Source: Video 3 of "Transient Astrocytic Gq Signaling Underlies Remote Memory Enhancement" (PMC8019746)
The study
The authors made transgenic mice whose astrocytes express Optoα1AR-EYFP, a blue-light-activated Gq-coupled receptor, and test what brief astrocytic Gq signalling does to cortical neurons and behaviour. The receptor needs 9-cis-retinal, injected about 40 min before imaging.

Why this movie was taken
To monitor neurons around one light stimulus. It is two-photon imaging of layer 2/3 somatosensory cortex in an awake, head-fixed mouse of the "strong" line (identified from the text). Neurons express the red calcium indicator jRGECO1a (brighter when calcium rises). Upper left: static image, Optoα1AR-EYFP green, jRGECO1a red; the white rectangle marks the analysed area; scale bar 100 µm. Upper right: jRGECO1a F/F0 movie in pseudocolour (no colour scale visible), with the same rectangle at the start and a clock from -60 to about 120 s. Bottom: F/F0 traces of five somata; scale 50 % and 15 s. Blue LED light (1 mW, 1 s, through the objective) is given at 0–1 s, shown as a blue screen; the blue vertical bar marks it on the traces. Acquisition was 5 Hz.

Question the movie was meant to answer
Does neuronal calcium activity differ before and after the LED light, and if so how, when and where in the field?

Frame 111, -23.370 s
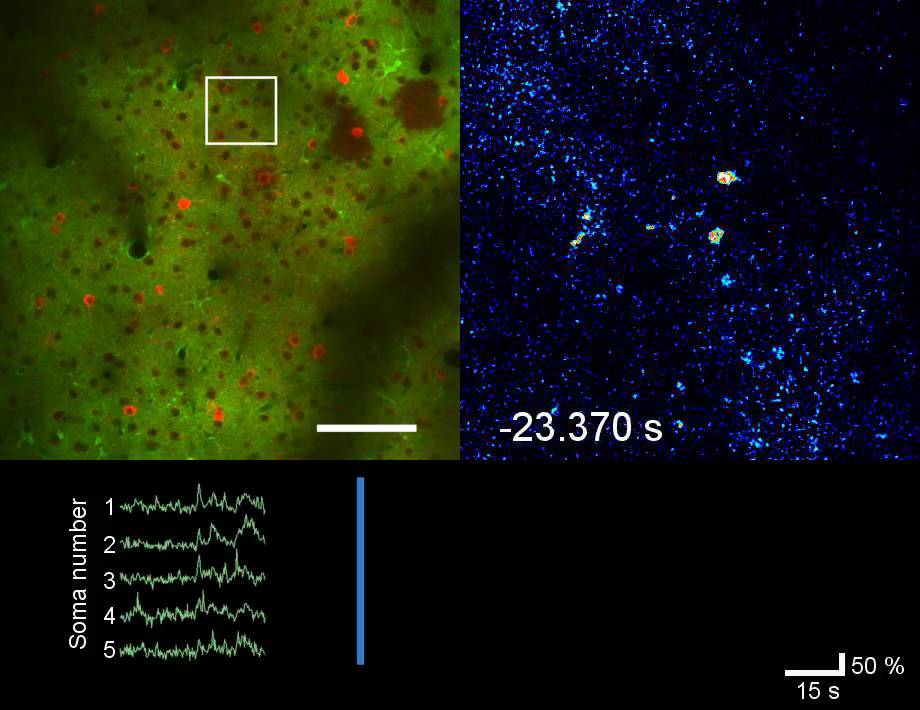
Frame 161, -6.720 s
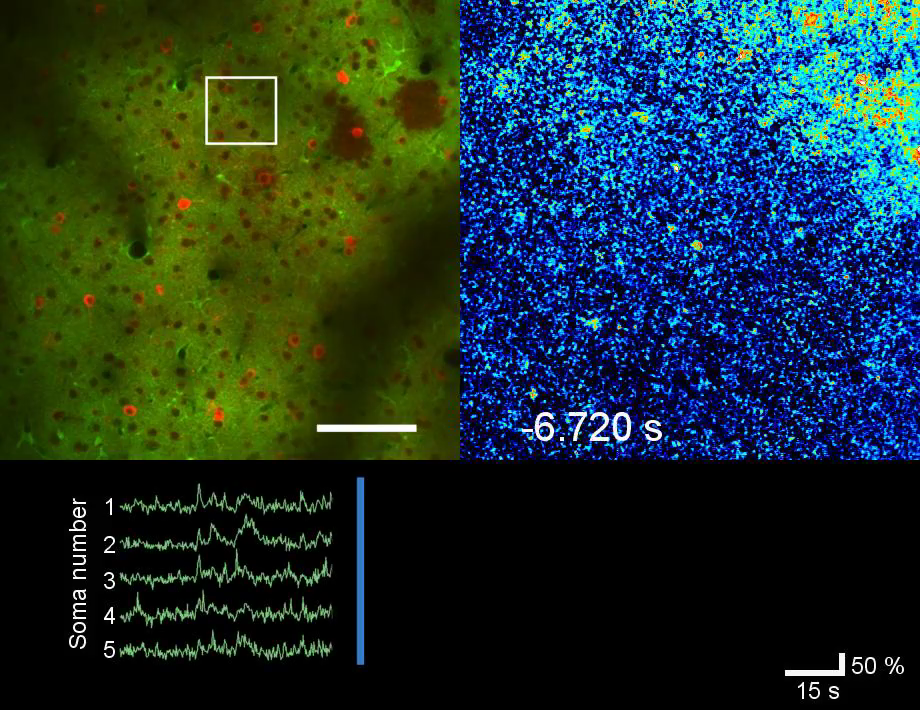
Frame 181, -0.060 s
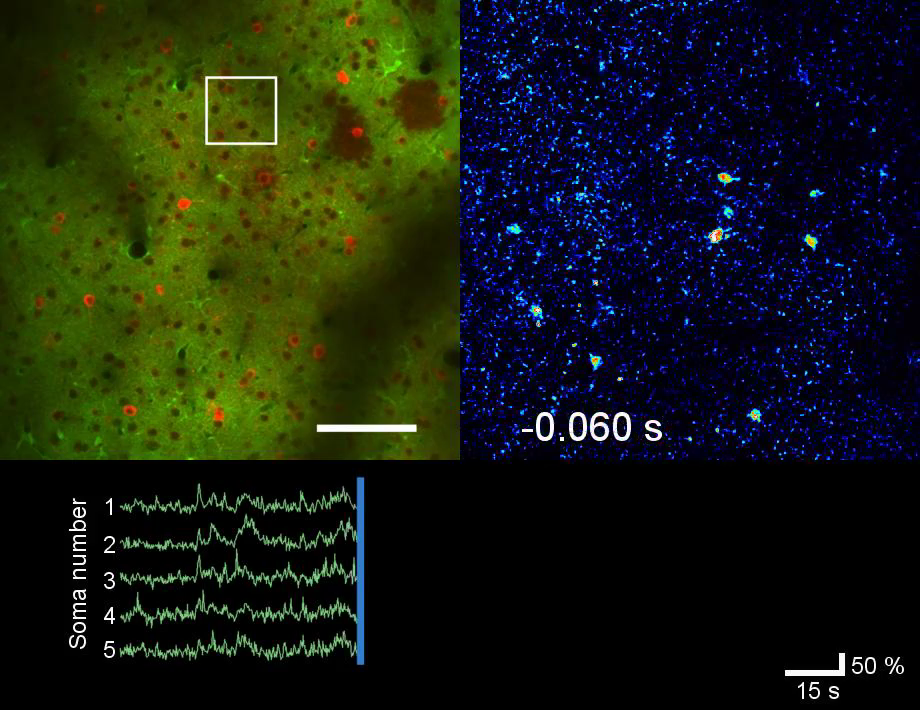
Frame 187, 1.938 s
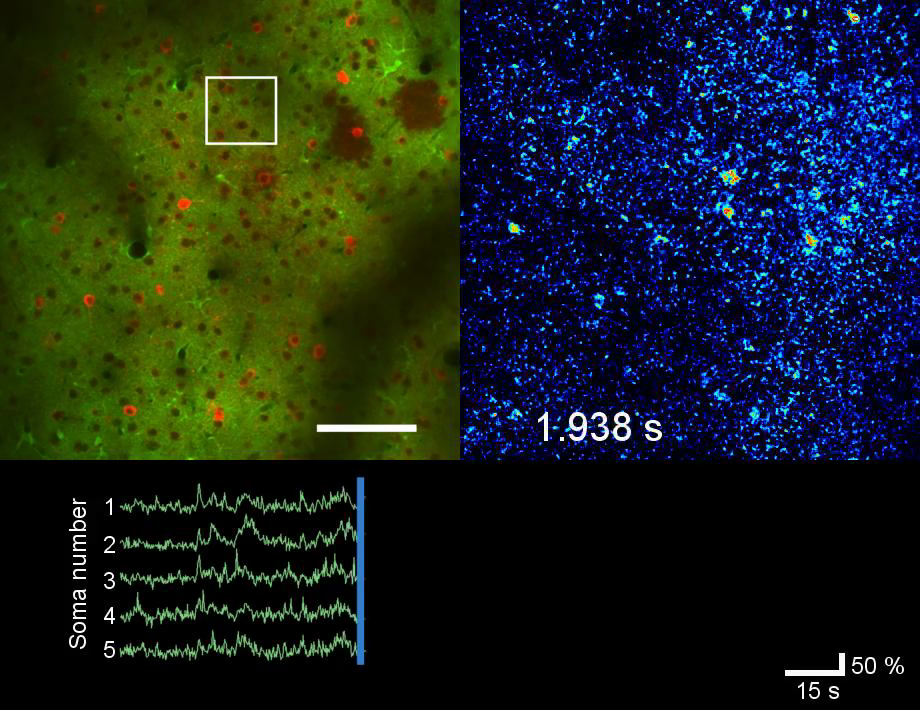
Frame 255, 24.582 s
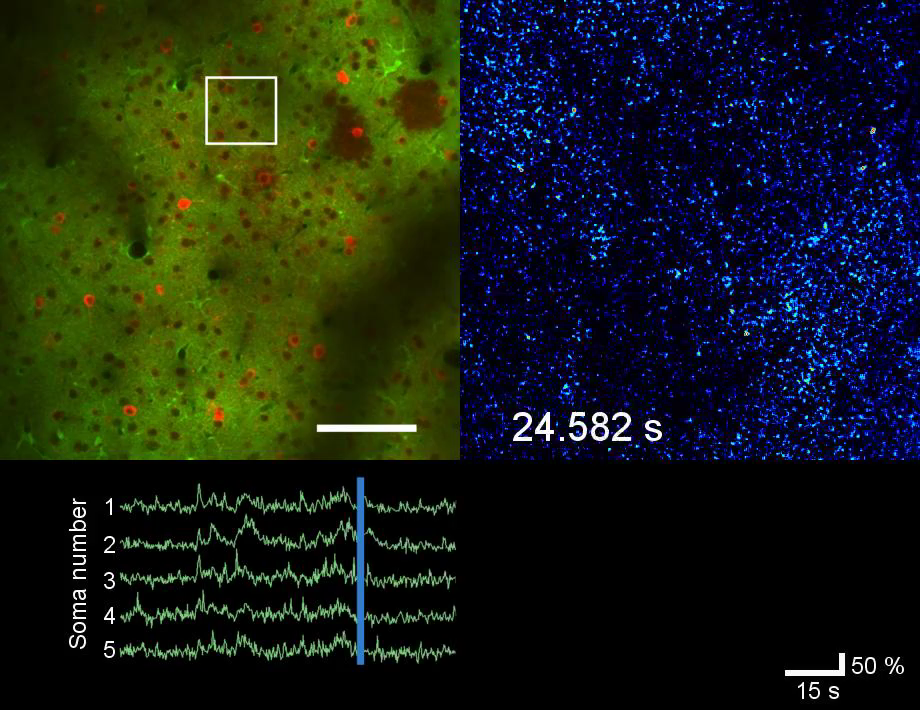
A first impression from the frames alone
Large shared events may follow a slow rhythm of about 23-28 s, so the post-light quiet could fall in its trough. The largest or longest events lie near -28, -6 to -4, 50, 74.5 and 99 s, and a weaker regional one lies at 21.9 s. If 21.9 s is an attenuated cycle, the spacing is roughly 23-28 s and the last two intervals are both near 25 s. Soma 2's broad elevations near -28, -4, 50-53 and 99 s fit the same sequence. Lulls at 55-65 and 81-97 s fall between these events, as does the deepest quiet at 5-15 s. Established knowledge: arousal and locus coeruleus activity fluctuate over tens of seconds. Inference: light may have weakened one cycle (21.9 s) without stopping or resetting the rhythm, or the quiet may be mostly an ordinary trough. Events near -40, -14, 41 and 70 s break the pattern and the choice of peaks is post hoc, so confidence is low to moderate.

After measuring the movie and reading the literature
Shared brain surges show no proven slow rhythm
In this single three-minute recording, big shared surges of nerve-cell activity happen to look about 25 seconds apart, but the spacing is not statistically convincing, and the 49-second hush around and after the light is longer than the gap after any of the six other surges.

What could not be tested comes first. This is one trial from one mouse, without a long unstimulated recording, random-phase light or pupil tracking. A weak rhythm is therefore not excluded and the cause of the events is untested.

The events are real. All five surges named by the first reader are present, at -28.4, -5.1, 49.9, 74.2 and 98.2 s, and five of five plotted somata follow the field (correlations 0.68 to 0.90).

The rhythm is not established. The 26 s spectral peak looks strong alone (p = 0.002), but none of three field readouts passes once the search over frequencies is counted (p = 0.17 to 0.43), nor does any of four usable soma traces. Some results lean the other way: the autocorrelation near 24.6 s is nominally significant in some readouts and event times are borderline. A planted strict rhythm of 0.8 SD is detected in 93% of trials, a jittered one in only 37%. The supposed attenuated cycle at 21.9 s is smaller than the events at 31 and 41 s, and the pair at -40 and -37 s breaks the sequence.

The paper's Figure 2A plots the same trial for longer. Read by eye, both earlier predicted cycles are missed and two of three later ones fit: two of five overall.

An ordinary trough does not account for the whole quiet. After the -5 s surge, activity stays low for 49 s, against 2 to 16 s after the six other surges; surrogates built from the rest of the movie match the 40 s light-locked quiet with p = 0.0005. Against this reading, the first ten seconds after the surge are no quieter than after two of the six others, so ordinary decline may explain the initial fall. Across mice the authors find suppression in seven transgenic but not eight wild-type animals, nor in six with an A1 antagonist, averaged over repeated trials. One lucky phase would not explain that. That this trial's quiet is astrocytic is inferred from those groups.

Slow shared fluctuations tied to arousal are known and described as 1/f (Okun 2019; Reitman 2023). What would be new is a preferred 24-27 s spacing, and that is unproven. The two other movies show astrocytes and cannot test it. The most likely reading is irregular shared events interrupted by the reported suppression.

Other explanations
(a) Weak or jittered 24-27 s rhythm, one cycle attenuated, not reset. About 12%. For: autocorrelation, 2 of 3 forward fits, low power for jittered rhythms. Against: 0 of 3 readouts pass; 0 of 2 backward cycles; 21.9 s is not special; 24.2 s steps back from 49.9 s give 1.5 and -22.7 s, against observed -5.1 and -28.4 s.

(b) Rhythm starts or resets after light (50, 74, 98, 123 s). About 8%. For: even spacing; post-light autocorrelation 0.32 at 24.6 s, p = 0.004 (0.08, 0.04). Against: searched-band p = 0.45-0.61; nothing clear near 147 s; one trial, post hoc.

(c) Quiet mostly an ordinary trough. About 5% for the whole lull. For: the first 10 s after the surge are matched or beaten by 2 of 6 other surges, and 55-65 s (0.121) nearly matches 5-15 s (0.103); so ordinary post-surge decline may account for the initial fall. Against: duration beats 6 of 6; surrogate p = 0.0005; WT and CPT groups show no drop.

(d) Motion or display artefact makes the haze. Low. Author-plotted soma traces rise at the same times in 5 of 5; a dark vessel-like hole stays dark in frames 405 and 479. Clipping makes amplitudes ordinal only; motion was not measured on raw images, which are not in the movie.

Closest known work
Nearest for the event: PMC8019746 (opened), Fig. 2A plots the same trial and the paper reports the suppression; it does not report a rhythm.

Nearest for the slow fluctuations: PMC6458908, Okun 2019 (opened, passages): mouse medial prefrontal spike trains have 1/f spectra; at 0.1 Hz or below population rate correlates highly with pupil area. Same: shared fluctuations over tens of seconds. Differs: electrophysiology, other area, no light.

PMC10089924, Reitman 2023 (opened, passages): in awake mouse visual cortex, neuronal and astrocyte calcium fluctuate together with pupil and movement; NE-sensor power is roughly 1/f with excess at 0.01-0.03 Hz; arousal-associated neuronal activity falls after astrocyte calcium events. Differs: other area, no Optoα1AR pulse, slower band.

Abstract openings only: PMC8853659, PMC10238096 (arousal and cortex), PMC10487464 (Opto-Gq mouse vasculature).

Left as new: only the unproven suggestion of a preferred 24-27 s spacing in one trial.

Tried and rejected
Three field readouts, whole movie and post-light: 0 of 6 pass the searched-band test. Event-time vector strength: borderline, 0.046-0.055, picking uncorrected. Soma spectra: 0 of 4 usable pass; soma 2 was mis-tracked in a check and re-digitised in a check. Spatial maps: -28 and -5 s strongest upper or centre right, 74 and 98 s strongest lower or centre left; weak evidence against one generator, since slow field drift could contribute. Peak-aligned comparison: at +10-20 s the -5.1 s event is lowest of 7 (0.104 against 0.248-0.385), but at +5-10 s it is not (0.248, against 0.113 after 49.9 s and 0.161 after -55.3 s); therefore replaced by end-aligned lulls. The rank of 0.005 among overlapping 40 s windows is not used as a significance value. Surrogates in a check use residual resampling on a clipped ordinal signal, so p values are approximate. Fig. 2A was read by eye from a low-resolution image.

